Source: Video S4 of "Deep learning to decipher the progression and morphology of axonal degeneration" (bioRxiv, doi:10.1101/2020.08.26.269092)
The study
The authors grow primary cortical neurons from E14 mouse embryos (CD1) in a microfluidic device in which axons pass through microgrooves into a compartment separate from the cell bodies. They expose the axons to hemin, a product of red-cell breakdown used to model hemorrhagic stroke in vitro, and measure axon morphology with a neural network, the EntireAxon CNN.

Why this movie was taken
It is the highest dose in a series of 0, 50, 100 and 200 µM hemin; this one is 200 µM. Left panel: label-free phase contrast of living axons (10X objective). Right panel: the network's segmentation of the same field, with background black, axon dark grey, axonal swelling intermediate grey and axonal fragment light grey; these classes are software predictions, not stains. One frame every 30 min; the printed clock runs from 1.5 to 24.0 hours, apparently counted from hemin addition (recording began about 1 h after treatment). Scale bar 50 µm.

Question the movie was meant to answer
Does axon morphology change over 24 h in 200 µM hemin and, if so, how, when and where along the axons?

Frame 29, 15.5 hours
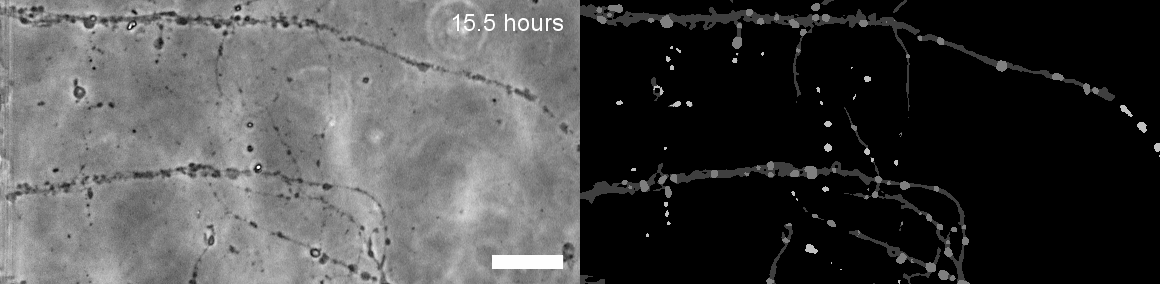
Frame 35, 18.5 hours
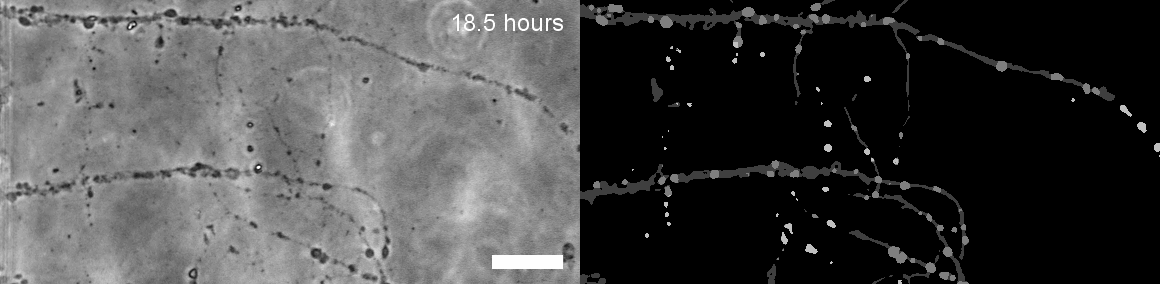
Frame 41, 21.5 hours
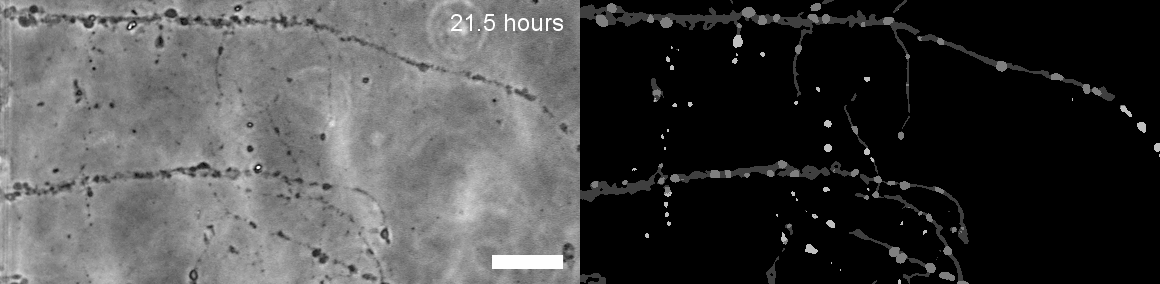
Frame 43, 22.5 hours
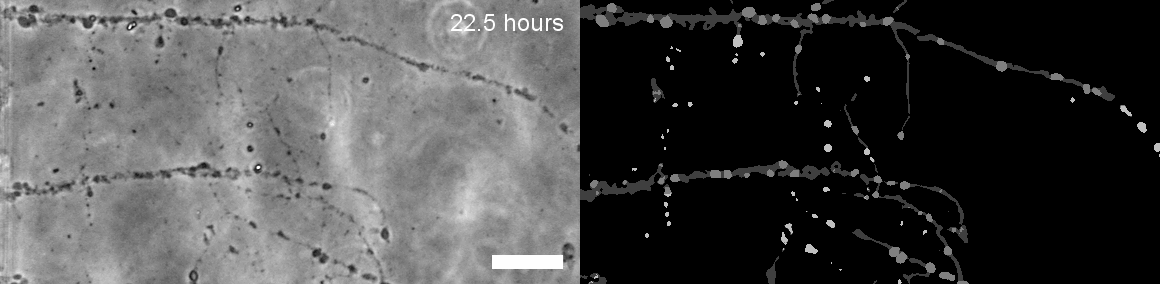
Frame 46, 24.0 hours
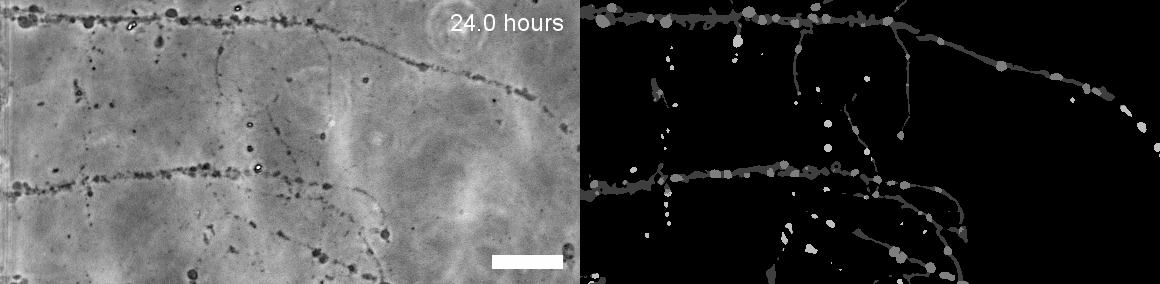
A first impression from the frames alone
The curved arm may be isolated at its cable end while it shortens at its far end. Seen: the fibre joining the dark bulb to the arm is clear early, very faint by about 18.5 to 19.5 h and hardly visible at 22.5 to 24.0 h, while the near end of the arm looks thicker and darker. In the same period the far terminal bulb backs up the arc. Inference: this segment may be contracting with no continuous link to the soma, so force would be generated locally in a severed or nearly severed piece. That would make ordinary retraction towards the soma a poor description. A very thin intact thread remains possible, and the notes did not consider this end.

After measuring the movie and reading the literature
Axon link fades; a cut is not shown
In one dying nerve fibre, the thread joining a curved arm to its cable fades over a day while the arm's far end pulls back, but this movie cannot show that the thread was cut, and the arm's near end does not contract.

The test that would settle this, membrane continuity across the link, cannot be run on an unlabelled 10X movie. What follows concerns one arm in one movie.

The first reader proposed that a curved axonal arm was cut off from its cable while it shortened at its far end. Two parts of the description hold and one does not.

The link does fade, from contrast of about 30 early to about 10 at 24 h. The decline begins near frame 14, well before the stated window. Its average stays above a local null of 0 +/- 2.5, though not above the 99% limit of a wider null. The far end also backs up. Until about frame 33 it is joined to a Y-junction; then a dark blob frees itself, moves about 20 µm in 1.5 h, fuses with a stationary bead and shifts only about 4 µm in the last 4.5 h (wider view).

The near end does not thicken or darken. Its width is constant, its density flat, and its edge shifts about 1 µm towards the cable. It looks darker because the link beside it is paler. The reader named this outcome as refuting.

The timing does not settle the matter. Over 80% of the backing up occurs while the link is measurable on average, but its weakest spot is already within the null range (6.2; nulls to 7.3). An earlier short break is possible. Nor does faintness prove a cut: in the vehicle control one link fell to 11.6, its weakest spot also within its null, and then recovered to 44.5 as a swelling travelled through it. This measurement cannot separate a thin intact link from a severed one.

Two other pieces point in different directions. In the paper's retraction example, the fragment stands still for 12 h once isolated. In the upper-left loop of the present movie, a bulb moves after its proximal thread nears noise, and the tip comes slightly closer. That is one case each way.

The best account is ordinary, at about 60%: a tethered end is released and recoils on a thinning axon, which then beads. Tension as the driver is inferred; recoil of cut cortical axons under tension and adhesion is known. The paper defines retraction degeneration as retraction ending in granular breakdown, without testing continuity, and its own map mostly leaves this arm out of that class. What is left as new is a description of one arm. A membrane label and a laser cut would decide it.

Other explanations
1) Arm already severed, recoiling as a cut piece (about 20%). For: weakest spot in the null range from frames 34-37; the upper-left loop (1 other axon) moves after its thread nears noise. Against: near end does not move towards the arm or thicken (its stated refuting outcome); link average above local null; in S6 the isolated fragment stays at x 88-89 for the last 12 h. The S6 evidence is 1 case: thread loss and the stop coincide within an hour (index 29.9 at frame 17, 15.7 at 19, non-monotonic, 22.7 at 15), the bulb was not tracked at frame 15, and the index has no independent null.
2) A swelling travelling back along a persistent fibre and fusing with a bead (about 15%). For: it does fuse. Against: no fibre is visible behind it after frame 36, although invisible thin fibre is equally possible here.
3) Focus, illumination or drift artefact (about 3%). Against: near end 10 px away changes little; drift corrected; local null flat.
Test of whether faint means cut: in control S1 (1 axon) an intact link fell from 19.6 to 11.6 and rebounded to 44.5 when a swelling travelled along it. Its weakest spot, 8.6 (nulls to 8.9) then 6.3 (nulls to 7.0), also fell inside its own null range while intact. So the measurement cannot tell an intact faint link from a cut one. The main link's spot did go lower (3-4).

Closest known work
Nearest opened: PMC8534012 (published version of the source): same data, 'retraction, then granular degeneration'; the passages read do not test continuity.
PMC7815929 (opened in passages): cortical axons cut with an AFM tip retract; modelled as internal tension resisted by adhesion, with arrests and sudden bursts. Same: a freed end retracts in a burst. Differs: mechanical cut, 30 min, no hemin.
PMC7563147, PMC5660205, PMC5779230 (search summaries only): axonal actomyosin tension; retraction after laser axotomy.
PMC6702139 (cited in PMC7815929): could not be opened.
Left as new: only the description of this one arm, with its link fading, near end fixed and far end released.

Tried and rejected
A darkest-pixel contrast metric was dropped because its noise floor is not zero; replaced by a mean-profile metric with displaced-line nulls. The wider-area null (SD about 4.5, uneven background) is reported but the local null is preferred; the conclusion on the final link value depends on that choice. CNN masks on an approximate centreline gave a stable background gap at s 7-13 and 'axon' over most of the link to frame 46; not used as evidence either way. A second S1 stretch (x 256-267) was rejected because its null lines cross another fibre. My first version said that loss of the weakest spot followed the retraction; withdrawn, because the spot is already inside the null range during it.

